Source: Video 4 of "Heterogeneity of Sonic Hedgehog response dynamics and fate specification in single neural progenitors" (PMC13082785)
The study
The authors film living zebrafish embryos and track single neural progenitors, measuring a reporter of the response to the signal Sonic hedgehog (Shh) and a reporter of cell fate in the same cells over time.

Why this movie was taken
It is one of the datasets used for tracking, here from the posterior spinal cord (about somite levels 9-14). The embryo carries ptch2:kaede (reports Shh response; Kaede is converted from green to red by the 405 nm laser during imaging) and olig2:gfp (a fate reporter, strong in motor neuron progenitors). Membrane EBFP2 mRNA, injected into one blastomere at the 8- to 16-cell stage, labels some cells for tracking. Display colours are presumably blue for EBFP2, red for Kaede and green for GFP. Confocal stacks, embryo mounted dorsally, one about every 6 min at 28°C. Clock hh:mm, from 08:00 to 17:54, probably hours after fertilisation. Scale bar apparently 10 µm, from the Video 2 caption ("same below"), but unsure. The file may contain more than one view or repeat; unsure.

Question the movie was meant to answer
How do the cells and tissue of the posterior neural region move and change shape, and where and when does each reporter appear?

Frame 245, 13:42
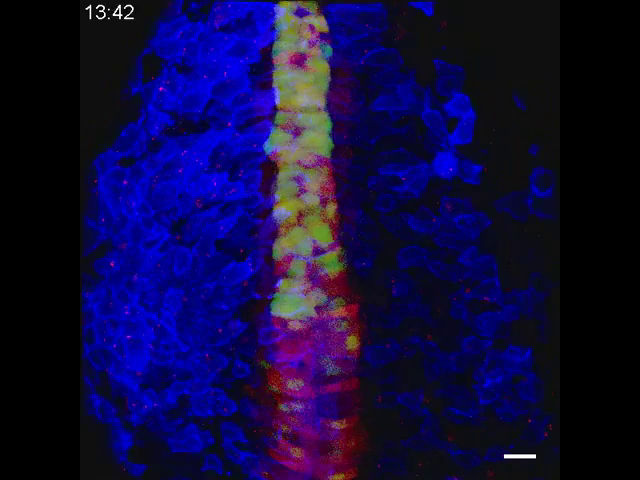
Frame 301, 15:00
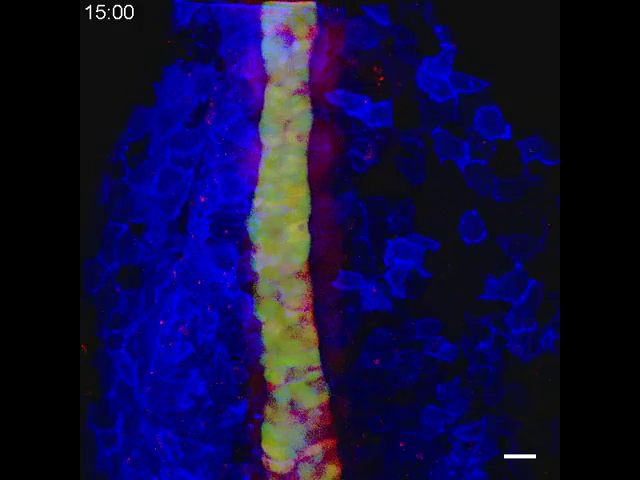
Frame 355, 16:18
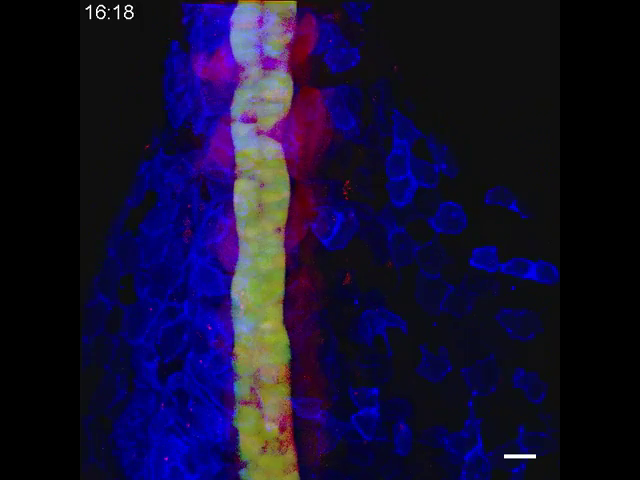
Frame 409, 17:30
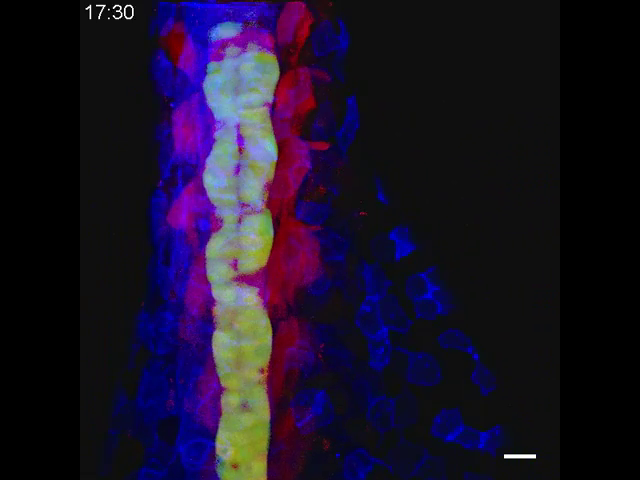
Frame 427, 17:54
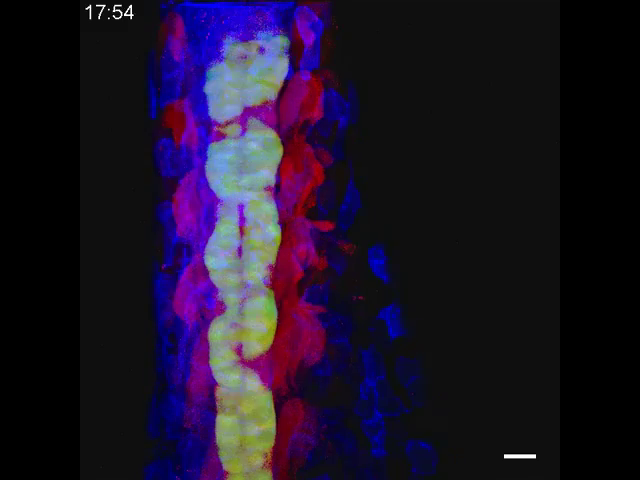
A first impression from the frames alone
The column's notch grows from an existing transverse row of Kaede-positive, GFP-poor cells and opens toward one side only. Seen: at 15:24-15:36 a thin Kaede-positive, GFP-poor band crosses the column just anterior to a sharp change in label mix. From 15:54 a hole and then a notch occupy about the same place relative to that landmark. The notch widens toward the sparser flank, while the denser-flank side stays as a GFP-positive bridge. By 17:54 one half of the column curls around the gap. Inference: the gap probably does not arise because bright GFP cells lose signal; a row that never reported fate strongly is pulled open or spreads. A line crossing the midline would fit a small family of cells, because zebrafish neural progenitors are known to divide across the midline and place daughters on both sides. One-sided opening suggests unequal tension or unequal contribution. Depth could mimic a gap.

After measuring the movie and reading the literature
One gap in motor column shifts sides
In one zebrafish embryo, seen from above, one crooked break already present in the glowing column of motor-neuron precursor cells closed on one side and opened into a notch on the other.

First, the limits. This is one gap in one embryo, seen in an opaque projection. Cross-sections and 3D cell tracks, which both the depth question and the family question need, are not available.

What is seen: the motor-neuron progenitor column does not fill evenly with olig2:gfp. One GFP-poor patch, in view from about 14:36-15:00, becomes a stepped break across the column by 15:18-15:24. It can be followed to the final notch. The first reader was right that the notch grows from an existing GFP-poor band, and that bright cells do not visibly switch off: the right arm is at or near background GFP throughout.

The reader was wrong about the other side. The denser-flank side was not a standing bridge. Left/right gap area was 212/158 px at frame 326 and 25/412 at frame 382: the break closed on the left and opened on the right. The opening is mostly complete by about 16:12 and then roughly holds. Left area rises again late, though the window had drifted by then. A second gap 67-94 px anterior lost its left dip but became shallower on the right, so the side switch counts 1 of 2. Of two interior dark spots followed, one filled.

The notch is mixed. Its apex keeps more membrane label than the flank; its mouth loses blue and comes to match the Kaede-positive flank. That argues against a single row spreading, but does not identify the cells. Slow muscle is a plausible identity for the flank, from published work.

Does the flank shape the column? Dips face Kaede bulges on the left at frames 356-392, but not significantly on the right, where the notch is. In Video 3 the relation is mixed and even positive on the right early on. The notch also drifts 9-29 px from the nearest Kaede peak late. So flank pressure is unproved, as are unequal tension and shared ancestry.

The largest rival is depth or roll: GFP cells could lie beneath, or a tilting tissue could carry one dark region from left to right. Both arms coexisting at different levels argues against a simple roll, but I did not measure it.

Video 3, the one comparable movie, shows no such notch. The source reports variable olig2:gfp in posterior cells but no gap or side difference in what I read and viewed; Figures 3, 4 and 7 were not opened. The nearest other papers give motor-neuron alignment and neural-mesoderm coupling. I rate it real in 2D, single, and of modest interest.

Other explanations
1. Depth, display or roll, about 35%: GFP cells continue under or over the notch, are only dim, or the tissue tilts so that one GFP-poor region is seen first on the left and then on the right. For: opaque 3D projection, compressed display, flat red, no cross-sections; the side switch is what a roll could give. Against: gap at background GFP, continuous for about 2.5 h, and both arms coexist at different AP levels at frames 332-352. Roll was not measured.
2. Reporter loss in formerly bright cells, about 5%: against, no bright block fades. Before about 14:36 the patch is out of view, so earlier history is unknown.
3. A midline-crossing family spreading as one row, about 5%: for, the early band crosses the midline. Against, it is stepped, its arms have opposite outcomes, and apex and mouth differ in label. No lineage test possible.
4. Segmental clustering toward motor exit points, about 5% as sole cause: for, right-edge period mostly 86-91 px against 87-91 px for Kaede (frames 378-416) and published CaP migration near 16 hpf. Against: only one deep notch, phase not significant on the right.
5. Local damage or cell death: no debris noticed in the views; not tested.

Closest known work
Nearest opened: PMC13082785 (source): variable fate reporter in single posterior cells, later sorting suggested. Left as new: one gap's 2D history, closing on one side and opening on the other.
PMC5147773 (passages opened): motor neurons migrate to segmental exit points near 16 hpf and stay aligned with myotome; same tissue and time, but single CaP cells, no break in the progenitor column.
PMC7108867 (passages opened): neural tube and flanking mesoderm are mechanically coupled, and mutants can converge unequally on two sides; no notch in a fate domain.
PMC3486873 (passages opened): Hedgehog-dependent adaxial slow-muscle precursors beside the midline, a plausible identity for the Kaede flank; no neural indentation.
Xiong et al. 2013 and Tsai et al. 2020 (sorting, adhesion code) known only as cited in the source; not found by two searches, so overlap is not ruled out.

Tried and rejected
Claim that most other dark patches fill in: withdrawn, 1 of 2 followed. Red intensity as proof of Kaede-positive neural gap cells: rejected, flat. Gap area after frame 396: unreliable, window drifted. Segmental phase of the right notch: not significant, and its offset from the Kaede peak grows. First lip-width script crashed, rewritten; its value 6 px inside the edge mixes scalloping with the notch and is not used. Video 1 as a repeat: different reporter, still switching on.

